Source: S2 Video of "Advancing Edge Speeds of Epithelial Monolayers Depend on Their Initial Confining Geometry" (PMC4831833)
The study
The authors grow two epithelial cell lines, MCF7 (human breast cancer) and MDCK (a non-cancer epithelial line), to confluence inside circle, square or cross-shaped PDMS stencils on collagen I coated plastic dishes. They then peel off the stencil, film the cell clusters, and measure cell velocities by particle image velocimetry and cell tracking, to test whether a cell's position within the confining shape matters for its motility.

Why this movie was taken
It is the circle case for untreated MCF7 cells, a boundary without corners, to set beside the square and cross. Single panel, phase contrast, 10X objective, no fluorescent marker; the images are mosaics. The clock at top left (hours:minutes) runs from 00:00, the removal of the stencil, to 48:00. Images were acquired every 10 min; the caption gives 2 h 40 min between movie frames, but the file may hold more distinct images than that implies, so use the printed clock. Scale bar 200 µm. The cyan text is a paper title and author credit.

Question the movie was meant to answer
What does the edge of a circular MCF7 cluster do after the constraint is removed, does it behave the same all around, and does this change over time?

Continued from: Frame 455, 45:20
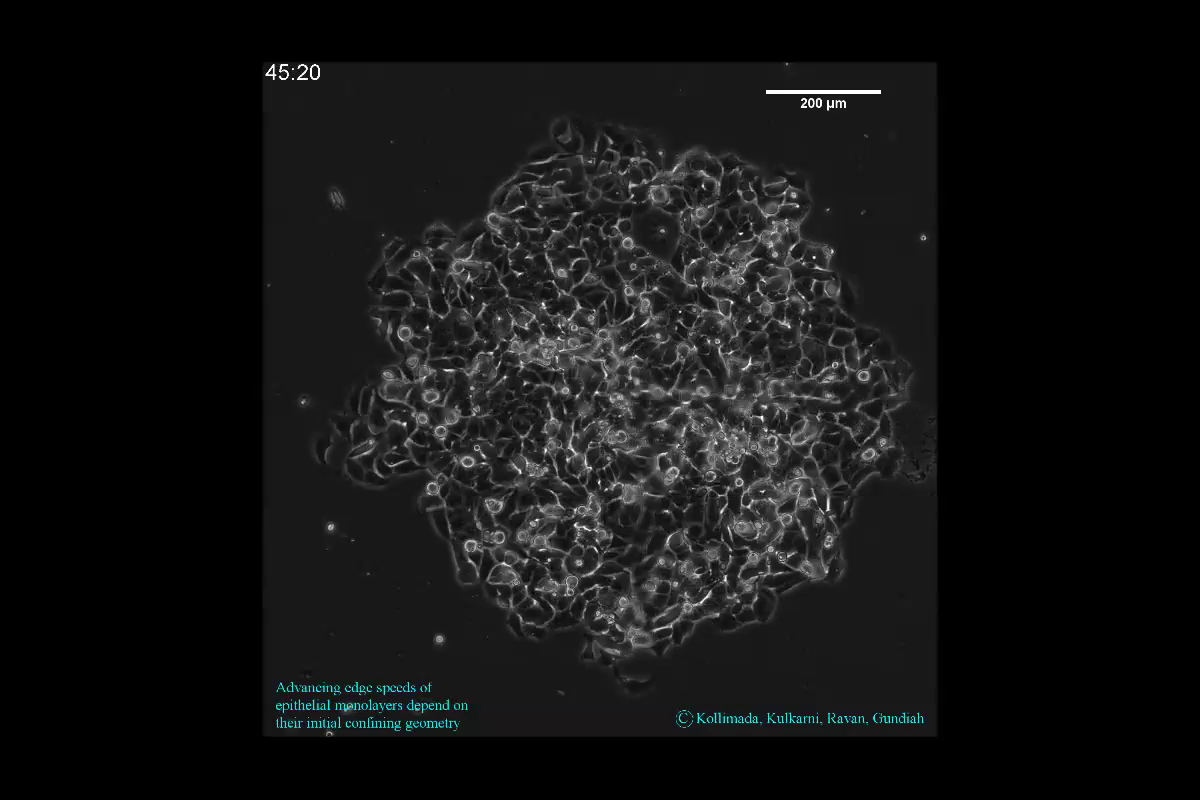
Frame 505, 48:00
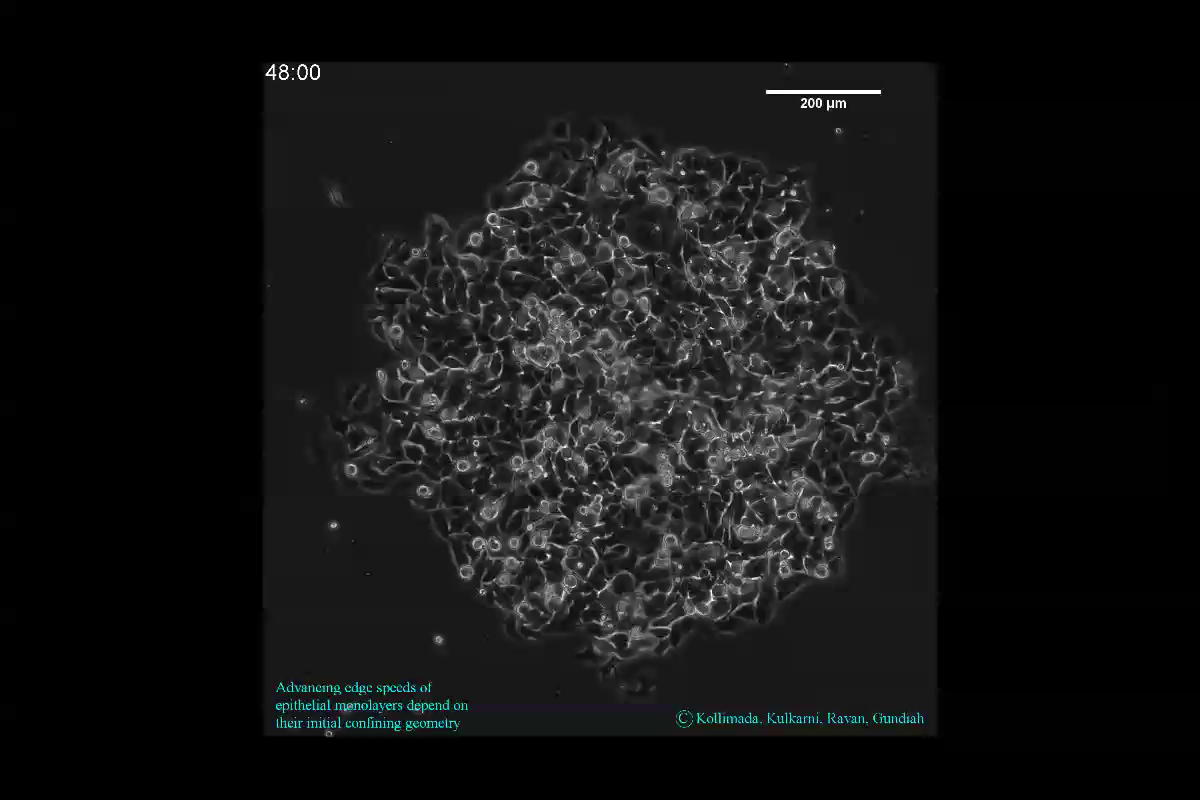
The colony ends as one joined sheet with little net advance over the last interval, about 1–2 µm/h on average. The top and right fronts barely moved, while parts of the upper-left and lower-left rim gained about 10 µm. The left lobe's clearly outlined cells sit about 30 µm behind their earlier front, and a rounded cell lies at its lower edge. A faint, thin band still reaches the old position, though, and the lobe's lower flank has spread outward, so its cells may have thinned or rearranged rather than withdrawn; the soft final image cannot decide.

More rounded cells lie along the rim. They could be mitotic or losing grip, but no division is resolved. The bottom tip cell has not clearly detached. The dark patch persists at similar size, and its bright body has travelled nearly 80 µm outward since 02:40; a very flat cell carried by the sheet therefore fits better than a gap, without proving it.

Over 48 h the cluster grew from about 650 µm to roughly 1 mm across its main axes, and its area doubled: first spreading, then left-biased advance, then rim-wide movement, and finally lobes that gain and lose ground. Spreading and traction probably contributed, with division's share unmeasured.

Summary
MCF7 cells behave here as a cohesive epithelial sheet. Rim cells probably pull outward on collagen, while junctions transmit that pull inward and spreading or division supplies area. At release (00:00) the cluster is a crowded layer about 650 µm across. By 05:20 the cells have mostly flattened, but the rim has gained only about 5 µm on average. By 10:40 the left and upper-left cells lead. By 18:40 the lower and right rims have joined, and from then to about 34:40 the edge averages 3–4 µm/h, in groups that turn the circle into lobes and notches. From about 32:00 some groups also retract: a deep left notch opens by 34:40, and the left lobe pulls back by 40:00 and re-extends by 45:20. The average advance falls to about 2.5 µm/h after 34:40 and lower still at the end. The cluster ends roughly 1 mm across, with twice its starting area and still joined, with rounded cells along the rim and on the sheet. No clear detachment or completed division was resolved.

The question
The movie answers this partly. The edge advances outward on all sides as a joined sheet, but not uniformly. It starts slowly and is left-biased by 10:40. It becomes more even by 18:40–24:00, then scallops (29:20), and from 34:40 slows while some groups lose ground and recover. Total advance was roughly 140–185 µm at the left, top, right and bottom, but nearer 120–130 µm on the lower diagonals and about 100 µm at the shoulder between the upper-left and top lobes. Thus a boundary without corners still produces local leaders, and these change over time. One cluster cannot show whether their positions are random or inherited from the irregular starting edge. Comparison with corners needs the other shapes, and the soft final image makes the last positions less certain.

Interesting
1. The left lobe advances, pulls back and re-extends (34:40–45:20). Its cells may build protrusions whose adhesions fail under contractile pull, or round up to divide. The reversal is fairly certain, the cause is not; an apparent second withdrawal at 48:00 is uncertain because a faint thin band remains at the old front. Imaging paxillin and actin with traction force microscopy, with and without mild myosin inhibition, would test this.

2. Cluster area roughly doubles over 48 h, and grows about 1.8-fold after 10:40, while interior cells stay near 600–700 µm² in a rough outline count until about 35 h and enlarge only modestly later. More cells must therefore lie in the layer, supplied by division or by piled-up cells settling into it, despite no division being resolved. I am moderately sure, because the outlines are approximate. Nuclear-labelled movies, with and without a proliferation block, would separate these.

3. A dark, flat-looking patch lies behind the top rim from 00:00 to 48:00. It can be followed in every image; from 02:40 it carries one bright body, which moves nearly 80 µm outward with the sheet. Its continuity is fairly certain. It is more likely an unusually spread, perhaps polyploid, cell than a gap over fixed collagen, but its brightness is close to that of the bare dish, so identity stays open. Membrane, nuclear and E-cadherin labels would distinguish these.

